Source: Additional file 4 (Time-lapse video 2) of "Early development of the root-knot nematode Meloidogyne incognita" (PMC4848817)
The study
The authors film living eggs of this plant-parasitic nematode, which reproduces without sperm contribution (mitotic parthenogenesis), and compare their early development with that of C. elegans. Eggs were taken from infected tomato roots and mounted on agar pads under a coverslip at about 22 °C.

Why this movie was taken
It documents the single-cell stage, before the first cell division. Two parts are shown one after the other, each with one untreated, unlabelled embryo inside its eggshell, in transmitted light (Nomarski or bright field, 40x oil objective); there is no fluorescent marker. The paper describes a granular cytoplasm, the nucleus as a large distinct sphere, and a perivitelline space at both poles of the egg. One focal plane was chosen by hand from 20 at each time point. Printed labels: part one, 30 min intervals, 225 time points (4.5 days); part two, 30 min intervals, 16 time points (8 hours). Playback frames may repeat time points. No scale bar is visible in the frames supplied; eggs average about 94 by 41 µm.

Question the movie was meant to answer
What, if anything, changes in the cell's outline, its cytoplasm and its nucleus before the first division, and over what time?

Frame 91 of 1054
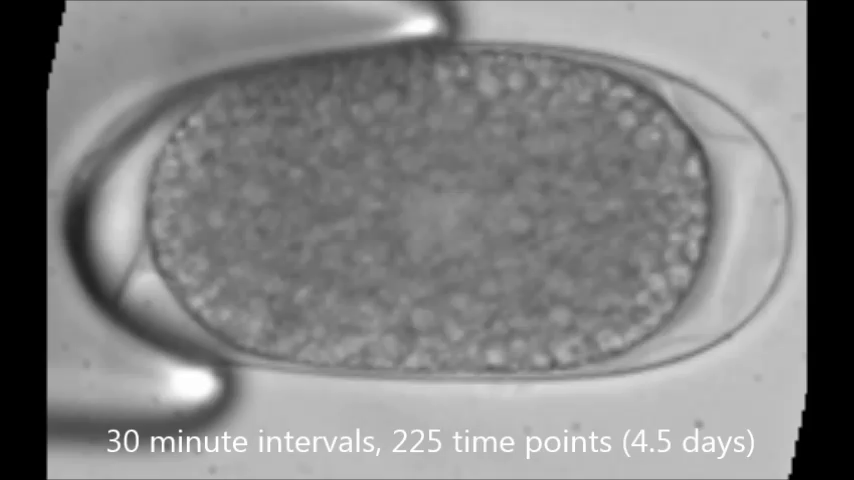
This is a single *Meloidogyne incognita* embryo that has not yet divided: one continuous mass of cytoplasm with no furrow or internal cell boundary. Its cytoplasm is packed with granules, probably mostly yolk and lipid, the stores a sealed egg must use to build a juvenile. The plasma membrane lies close to the eggshell along the flanks but rounds away from it at both ends, leaving the fluid-filled perivitelline space. Fine lines cross that space from the cell surface to the shell; they may be folds or strands of an inner envelope layer.

Near the cell's middle, a pale, granule-poor patch is probably the nucleus excluding granules, though its edge is too soft to be sure, perhaps because it lies slightly off this focal plane.

The title shown before this part names its subject, pseudocleavage: furrowing that opens again without dividing the cell. In C. elegans, sperm brings the centrosomes and the cue that polarises the zygote, and cleavage follows within about an hour. Here no sperm contributes, so the egg must find its spindle poles and axis another way; in two other parthenogenetic nematodes the mother's own centrioles persist and probably supply both [PMC11258339]. For now the outline is smooth and nearly symmetrical, without ruffles or constriction, and one frame cannot reveal which end will become anterior.

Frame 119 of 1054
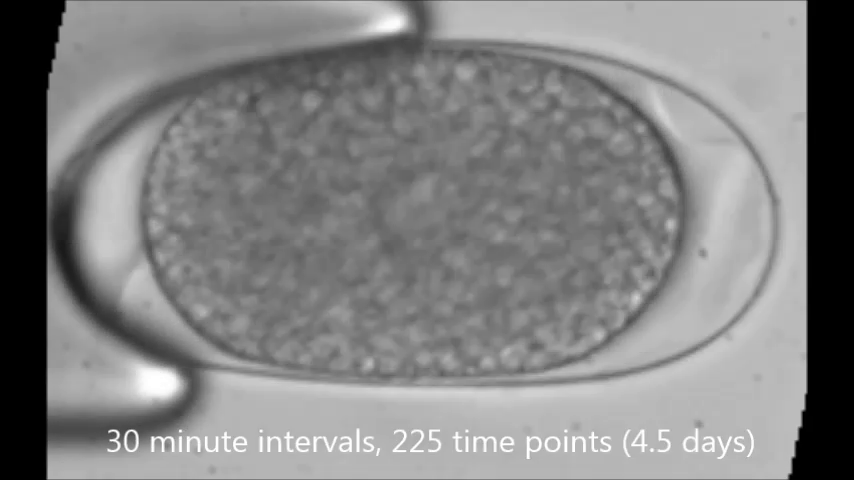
The undivided embryo draws in slightly from both ends of its shell while its granules keep moving. The cell becomes about 4% shorter while the shell keeps its length, so both perivitelline spaces widen, and the end farther from the meniscus becomes more rounded. Most of the retreat comes early in the interval and then slows; the cell's width hardly changes. This takes about four and a half hours.

The smooth outline suggests evenly distributed cortical tension rounding the cell, rather than a local contraction like a furrow. Fluid passing into the perivitelline space could also shorten it, as could thickening in depth; one focal plane cannot separate these, and part of the difference may be focus.

The granules change neighbours from one half-hour point to the next, and only about a third of small granule patches can still be matched at the end, so the cytoplasm is probably being stirred locally. The pale central patch drops out when the focus shifts and then returns in about the same place, with a slightly clearer edge. This strengthens the reading that it is a granule-free nucleus deep in the cell. It has not visibly migrated to either pole, and there is no sign of a spindle, so division does not look imminent.

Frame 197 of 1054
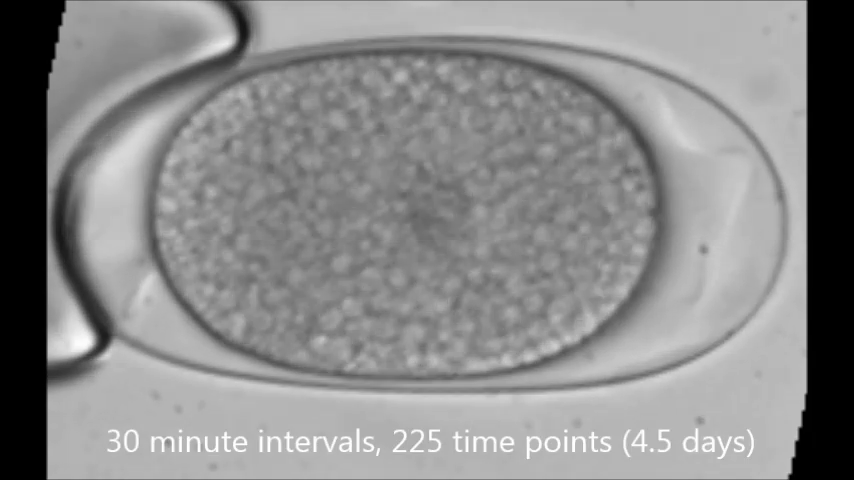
The embryo keeps drawing away from the ends of its shell, then stops, and over the same hours its cytoplasm falls almost still. The cell shortens by about another 6% over roughly the first nine hours and then holds its length for about four. The fastest part comes with a change of focal plane, so focus probably adds to it. Most of the retreat is at the end away from the meniscus, and the slowing noted earlier was only a pause.

The width does not grow to compensate, and the flanks sit slightly farther from the shell. This favours fluid passing from the cell into the perivitelline space over simple rounding, though hidden thickening could contribute. The smooth outline still argues against local cortical contraction.

At first the granules still shift between half-hour points; by mid-interval their pattern repeats almost exactly from one point to the next. The loss of motion was already under way before the focus changed, so it is probably real: active stirring may have stopped, or the cytoplasm may have stiffened. Low oxygen under the coverslip is a further guess.

The central patch turns from pale to dark as the focal plane shifts, so this is probably a contrast reversal, not nuclear breakdown. It stays near mid-cell, and no spindle or furrow is visible.

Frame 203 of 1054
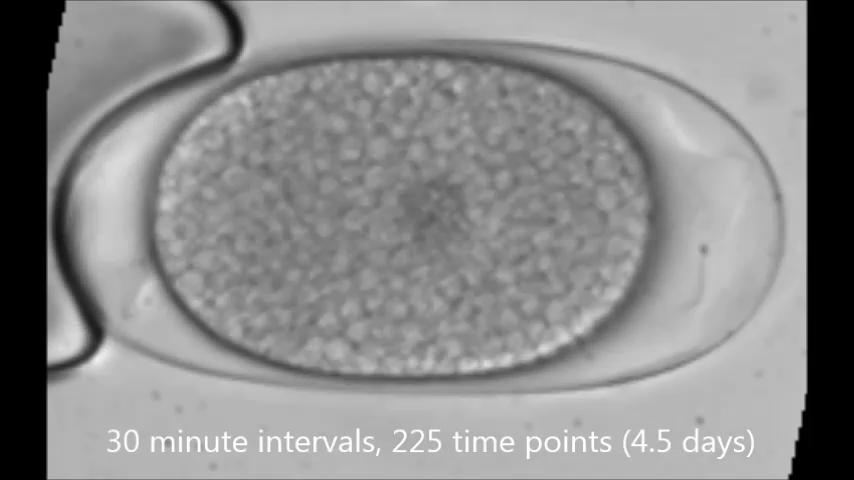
The embryo is essentially holding still: over about an hour it remains one undivided cell with a smooth cortex and no furrow. Its outline measures about 2% smaller in both length and width, but the shell's edge also softens and shifts as the focal plane changes, so this is not firm evidence that the cell has resumed shrinking.

The yolk or lipid granules look rounder and coarser for the same reason; the stores have probably not fused within this time. Even across the focus change, most small granule patches can be matched, shifted by only about a quarter of a micrometre relative to one another. The cytoplasm is therefore hardly being stirred, and bulk streaming can be excluded in this plane.

The dark central patch stands out a little better and stays at mid-cell. That fits a nucleus still in place, seen through overlying granules, with no visible sign of a spindle. Whatever the cell is preparing for division, it has not yet altered its visible architecture.

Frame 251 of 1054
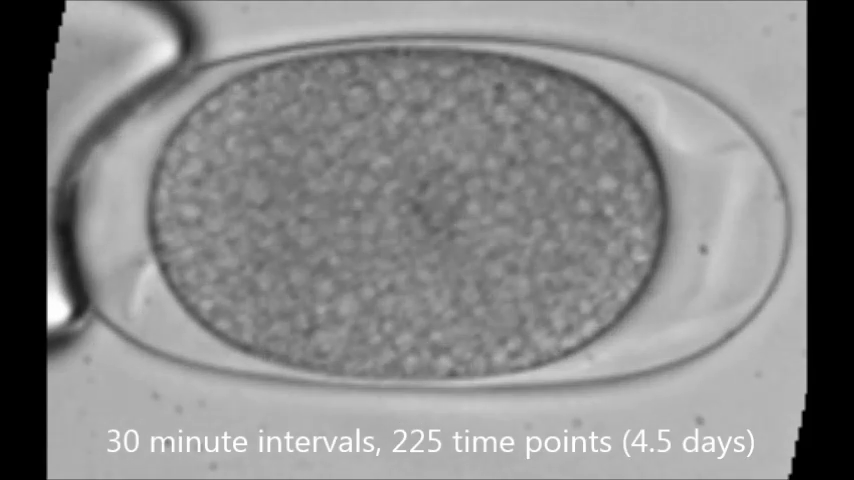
The embryo stays in its slow pre-division state, one undivided cell with a smooth cortex, for about eight hours. It looks about 3% longer and somewhat wider, but most of that comes and goes as the focal plane changes. Steady swelling is therefore unlikely. The apparent shrinkage in the last note was probably also focus, and the earlier 6% retreat may be partly overestimated.

The cytoplasm stays nearly motionless: whenever the focus is steady, even in the softer planes, the granule pattern repeats almost exactly from one half-hour to the next. Both perivitelline spaces persist, and the fine lines crossing the far one stay in place as they sharpen, which fits folds of a stable envelope layer better than active cell protrusions.

The dark central patch fades at the focal step, then returns faintly at mid-cell. This again fits an unmigrated nucleus beneath granules rather than breakdown of its envelope. The small dark marks there could be granules or nuclear material; no spindle is resolvable among them.

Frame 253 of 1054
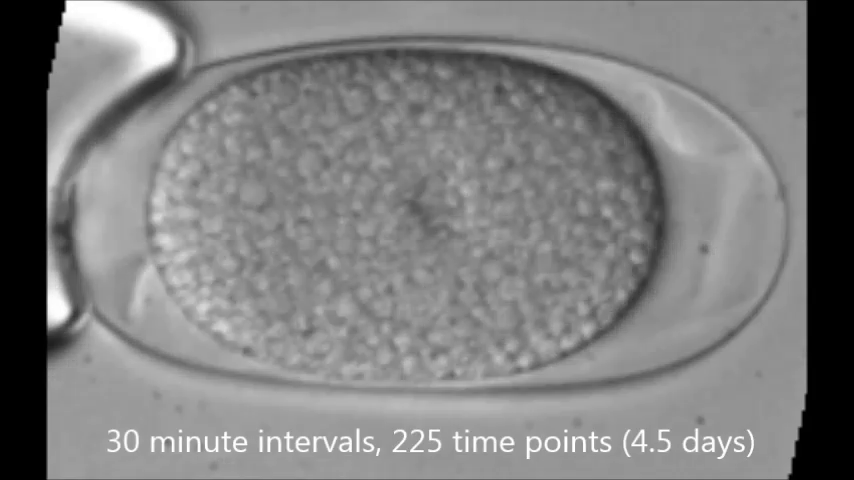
The embryo has not visibly changed over this single half-hour step. It is still one undivided cell, with the same length and width, both perivitelline spaces open and the envelope folds in place. The sudden bright edge on one flank and dark edge on the opposite one is a change in focus and optical contrast, not a cortical response.

The sharper view does show the stores better: rounded yolk or lipid granules reach almost to the membrane, with no obvious clear cortical layer. Nearly all granule patches can be matched across the change, shifted relative to one another by less than about 0.2 µm. That rules out streaming, and leaves almost no room for local stirring in this half hour.

The dark mark at mid-cell persists through the contrast change, so it is probably a real feature of the central region. It could be nuclear material or gaps between overlying granules; no nuclear outline or spindle can be traced.

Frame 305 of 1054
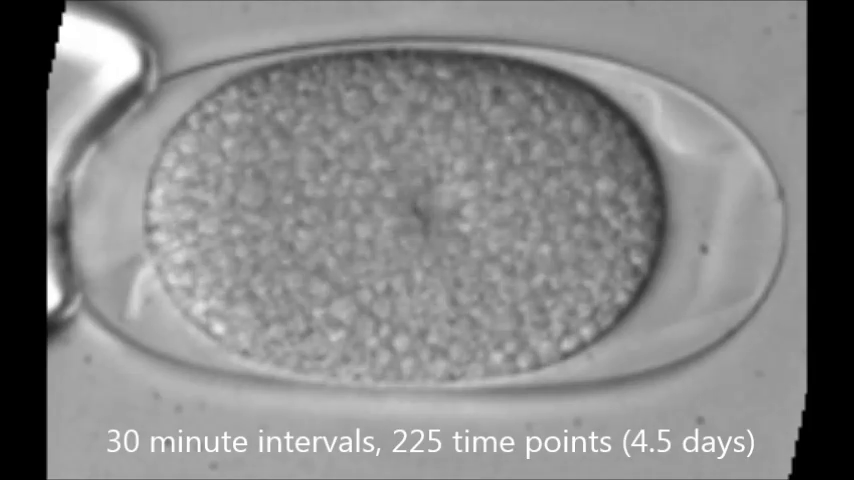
The embryo stays in its undivided state for about another eight and a half hours, and both its architecture and its cytoplasm are almost frozen. The membrane stays smooth, both perivitelline spaces remain open and the cell keeps its length within about 1%, so the earlier retreat is neither resuming nor reversing. The liquid boundary outside one end of the shell shifts, but the cell shows no matching response.

The focus is steadier here, so the cytoplasm can be judged well. Nearly every small patch of granules keeps its place relative to the others, with a typical shift of only 0.1–0.3 µm over the whole interval, well below a granule's width. This argues against both streaming and lasting neighbour exchange. The cytoplasm may have set like a gel, or the motors that stir it may be idle; C. elegans embryos enter such a suspended state without oxygen [PMC1343549], but whether that applies here is a guess.

The dark mark persists at mid-cell, changing slightly in shape but not heading for either pole. If it marks the nuclear region, the nucleus is still central; its state cannot be read, and no spindle can be made out.

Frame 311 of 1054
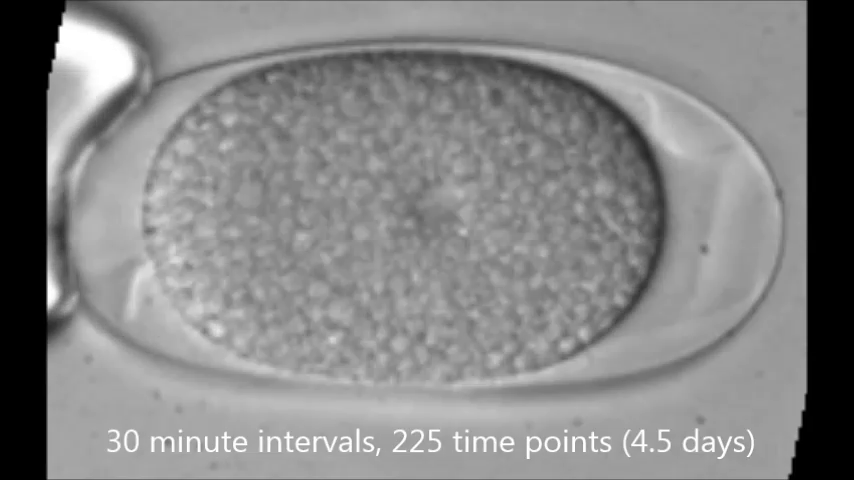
The embryo remains a quiet, undivided cell over two half-hour steps, and its granules stay put. The thin dark mark at mid-cell sharpens briefly beside a pale wedge, then gives way to a broader, smoother grey patch with a pale side. The granules around it do not travel: central patches can still be matched, shifted by only about 0.2 µm. The change in the mark is therefore more likely a small focus change, or something beneath the granules, than granules moving apart. The smooth patch could be the top of a granule-free nucleus showing through. It has no traceable outline and has not moved toward either pole, and the mark's quick change does not suit condensed chromosomes or spindle fibres.

Elsewhere, including the cortex at the meniscus end, granules hold their places just as closely, so the stillness is cell-wide. The cell's length, smooth membrane and perivitelline spaces are essentially unchanged, so nothing yet signals cleavage.

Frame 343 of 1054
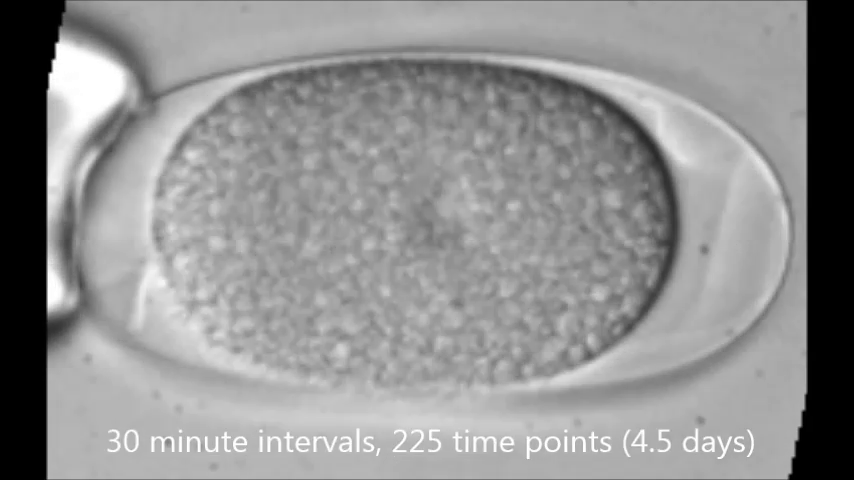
The embryo stays in its slow single-cell state for roughly another five and a half hours, keeping its size and shape. The cell and shell shift together by a small amount, so this is movement of the whole egg; cell length and both perivitelline spaces are unchanged within about 1%. Fluid exchange across the membrane therefore seems close to balance.

The granules still repeat their pattern almost exactly between half-hour points. By the end fewer patches match, mainly as the lower flank softens and the large granule near the meniscus end loses its outline, so focus drift explains this at least as well as movement. A bright granule near the cortex there can be followed throughout and barely moves.

At mid-cell, the thin dark lines return and the pale area beside them then becomes broader and rounder. The smooth grey patch in my last note was therefore transient. The pale area could be part of the nucleus showing between granules, but it has no complete outline, and no spindle or furrow is visible.

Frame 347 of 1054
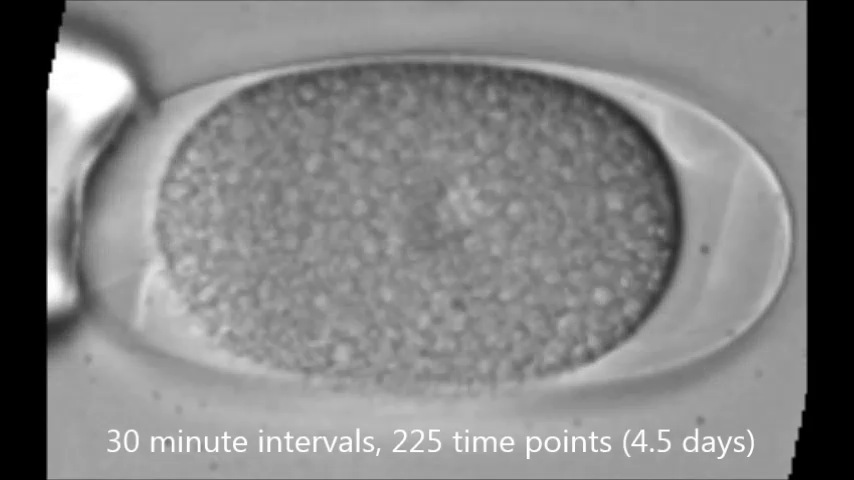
The embryo remains one undivided cell over what is probably a single half-hour step, with no furrow, cortical ruffle or sustained change in volume. Its length differs by only about 1%, both perivitelline spaces stay open, and the envelope folds keep their places. The upper flank and shell edge look slightly drawn in together, which points to a focal shift rather than contraction.

The granules near the meniscus end look different, but almost all patches can still be matched with shifts of about 0.2 µm or less. The cytoplasm therefore remains nearly motionless, and the new look comes from focus.

At mid-cell, the pale area now breaks up into small bright granules beside a smooth grey patch. This weakens my last suggestion that the pale area was nucleus: it may be a cluster of granules, with the grey patch the better candidate for a granule-free nucleus. That patch resembles the earlier transient one, so it probably comes and goes with focus. No nuclear outline or spindle can be traced.

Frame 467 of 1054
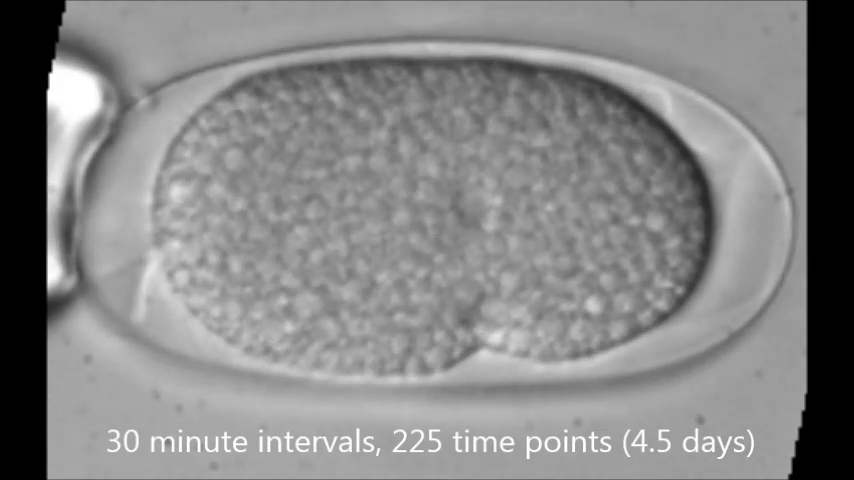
The embryo's long quiet phase ends abruptly: after about two more quiet hours its cortex constricts strongly, then relaxes over most of a day without dividing the cell. Within about an hour, opposite notches cut in nearer the meniscus end and pinch the cell into a small and a large lobe, while it lengthens by roughly 7% and narrows the far perivitelline space. The granules, nearly still until then, are shifted in that hour and afterwards hold their places again. Over the following hours the constriction comes to lie nearer mid-cell: the upper notch appears there and fades, while below a brief bulge between two dents gives way to a single deep notch, now shallowing. The whole interval lasts about 20 hours.

This fits the pseudocleavage named in the title. In C. elegans it is a transient furrow made as cortical actomyosin flows during polarisation; a similar mechanism is probable here, though a failed cytokinesis is possible. Against that, no spindle or paired nuclei are visible, and granules are again continuous across the cell. A sudden contraction followed by slow release suggests that tension is switched on quickly, but does not reveal which end becomes anterior. The dark central mark persists slightly farther from the meniscus, perhaps carried by cytoplasmic displacement.

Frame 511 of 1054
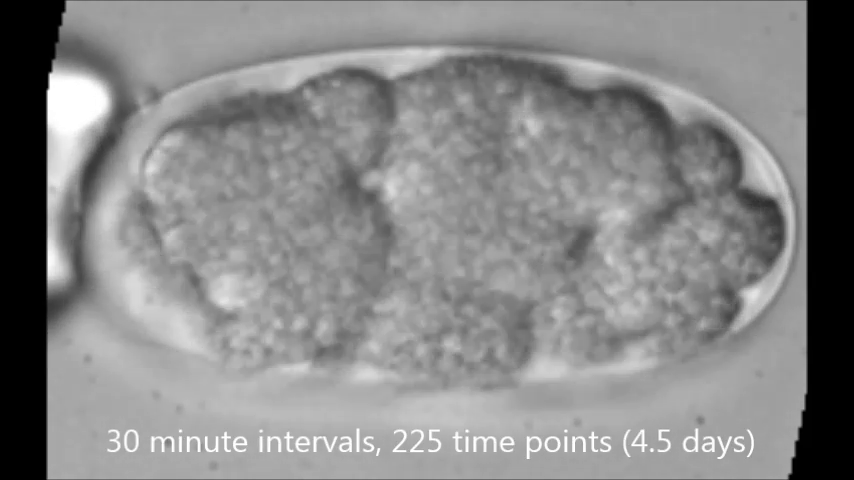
The embryo's cortex becomes violently active. The constriction first deepens again, now pinching off a lobe at the end away from the meniscus, so the relaxation I described was only a pause. That waist then opens and granules run across it again, before many furrows cut in at once and throw the cell into unequal lobes. This takes about seven hours, with most of the change in the second half.

The lobes are packed with granules, unlike the clear blebs of a locally detached membrane, so whole cytoplasm is being squeezed about, probably by uneven actomyosin contraction. They push into the far perivitelline space until one nears the shell pole.

A sharp, curved boundary crosses much of the far half, then disappears as the lobes rearrange, which favours deep folding over completed division. One plane cannot exclude separated fragments. These shifting furrows go well beyond a single pseudocleavage furrow. Abnormal contraction in a failing embryo is possible, but lobing alone does not show it: another embryo filmed in this study starts out similarly lobed, becomes two smooth cells within about two hours and goes on to form a worm. The central mark is lost, and no spindle or nucleus can be traced.

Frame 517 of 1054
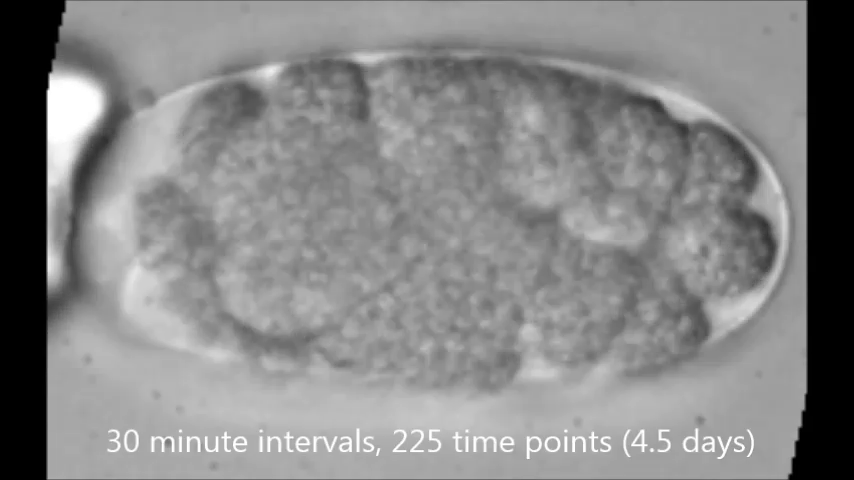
The embryo's cortex keeps contracting out of step around its surface, remodelling faster at the meniscus end than at the far end. If playback is even, this spans about two half-hour steps. At the meniscus end, a small rounded lobe bulges out and by the next step is no longer recognisable, replaced by several shallower lobes and a new curved boundary. At the far end, the same lobes remain identifiable: the small upper one broadens, the polar one draws slightly back from the shell, and a cleft deepens beside the lower one.

Local actomyosin contraction, displacing cytoplasm from one lobe to another, probably drives this. The upper furrow stays in about the same place, but the boundary running inward from it disappears, leaving granules apparently continuous through the middle. That again fits folding better than completed cleavage, although the focus also changes and could hide a membrane. The embryo now looks almost multicellular, yet no lobe shows a nucleus, so neither cell division nor normal progression can be inferred.

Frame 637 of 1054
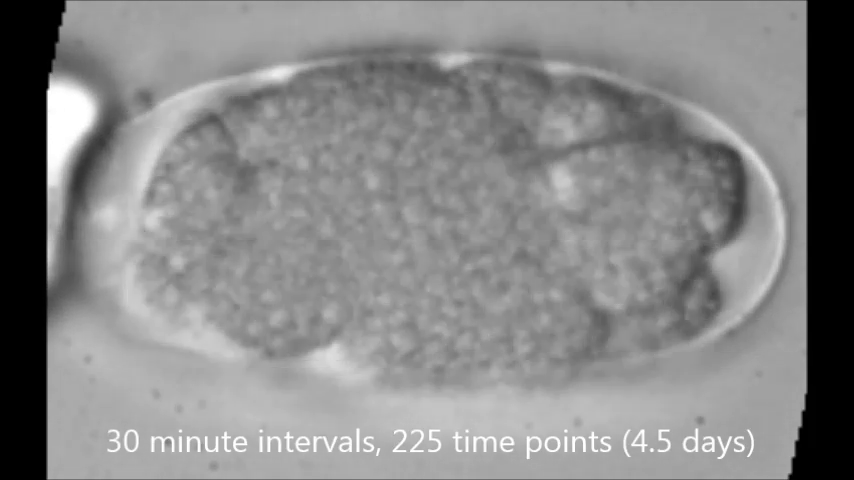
The embryo's cortex relaxes from its deep lobing and then contracts again, still without dividing. Early in the interval most clefts open and granules run unbroken through a single large body. This confirms, at least for most of those boundaries, that they were reversible folds rather than completed divisions. The cell also becomes roughly 10% shorter, with both ends blunted, as its end lobes are drawn back in. Later it partly re-extends and many lobes return around its surface; now a long, dark inward boundary marks a fold near the far end. This takes about 20 hours.

Between those bouts, contraction is mostly confined to the ends, where small lobes form and vanish, one at the meniscus end lasting several hours, while the flanks stay smoother. Actomyosin tension probably rises and falls unevenly around the cortex.

A pale patch persists in the upper far half despite this remodelling. It could be a displaced nucleus, but it has no traceable outline and a granule-poor region is equally possible. With no spindle visible, neither preparation for cleavage nor failing development can be established.

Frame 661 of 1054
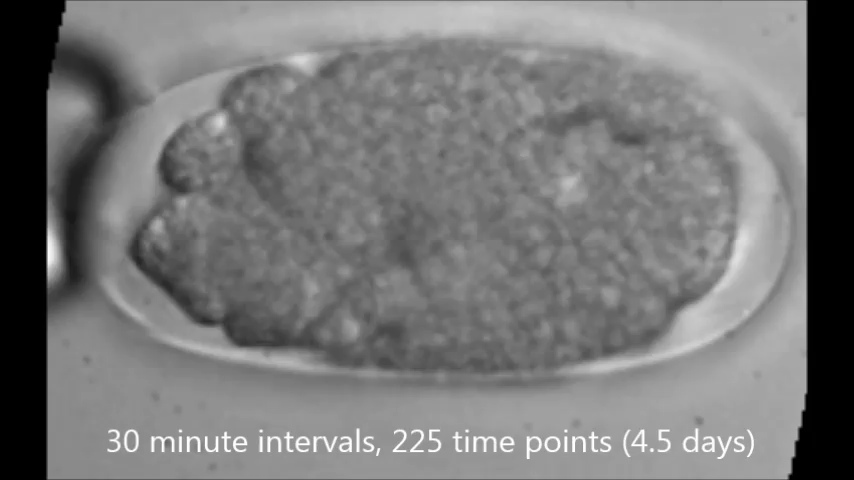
The embryo's cortex pinches off and then reopens a whole end of the cell without dividing it. The long inward fold in the far half goes first, and that end becomes smoother. At the meniscus end, the clefts join into a boundary that runs across nearly the full width and sets off a granular cap, which looks almost like a daughter cell. The boundary then retreats from its lower side until granules run continuously through most of it, while a new slanting cleft cuts in from the lower flank. This takes about four hours.

Successive local rings or bands of actomyosin probably tighten and release at different sites, rather than one furrow guided by a spindle. In the last step, small rounded lobes stand out at the meniscus end, but a large focus change comes with them, so some may only now be visible.

The pale patch stays in the upper far half, briefly rounder, then smaller. A displaced nucleus remains possible, but no complete envelope or spindle can be traced.

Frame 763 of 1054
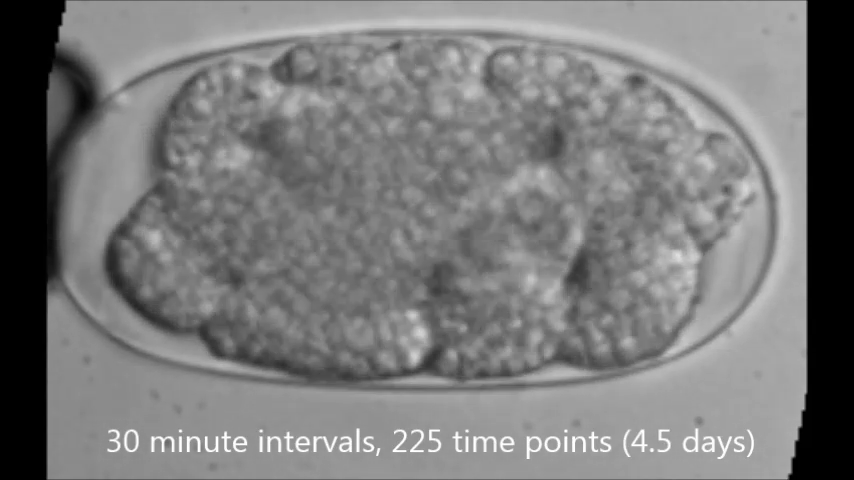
The embryo's cortex stays in continuous contraction, and the lobing now spreads from the ends along both flanks, still with no stable daughter cells. The meniscus end first smooths into a single blunt cone while the far end pinches off a rounded, granular cap. That cap merges back as clefts cut into the lower flank, another curved boundary crosses the far third and fades, and lobes then surround most of the surface. This takes about 17 hours.

One meniscus-end lobe begins small and narrow, then swells several-fold with a wide, granule-filled neck before shrinking again. Cytoplasm is probably being pressed into weak stretches of cortex by actomyosin tension elsewhere.

The pale patch repeatedly lies beside a dark cleft, which weakens my displaced-nucleus reading: it may be optical shading at a fold. A rounder grey area with a pale rim now lies between clefts in the far half and is a possible nucleus, but lobes overlapping in depth could look the same. Neither spindle nor cleavage is evident, so failing development remains possible.

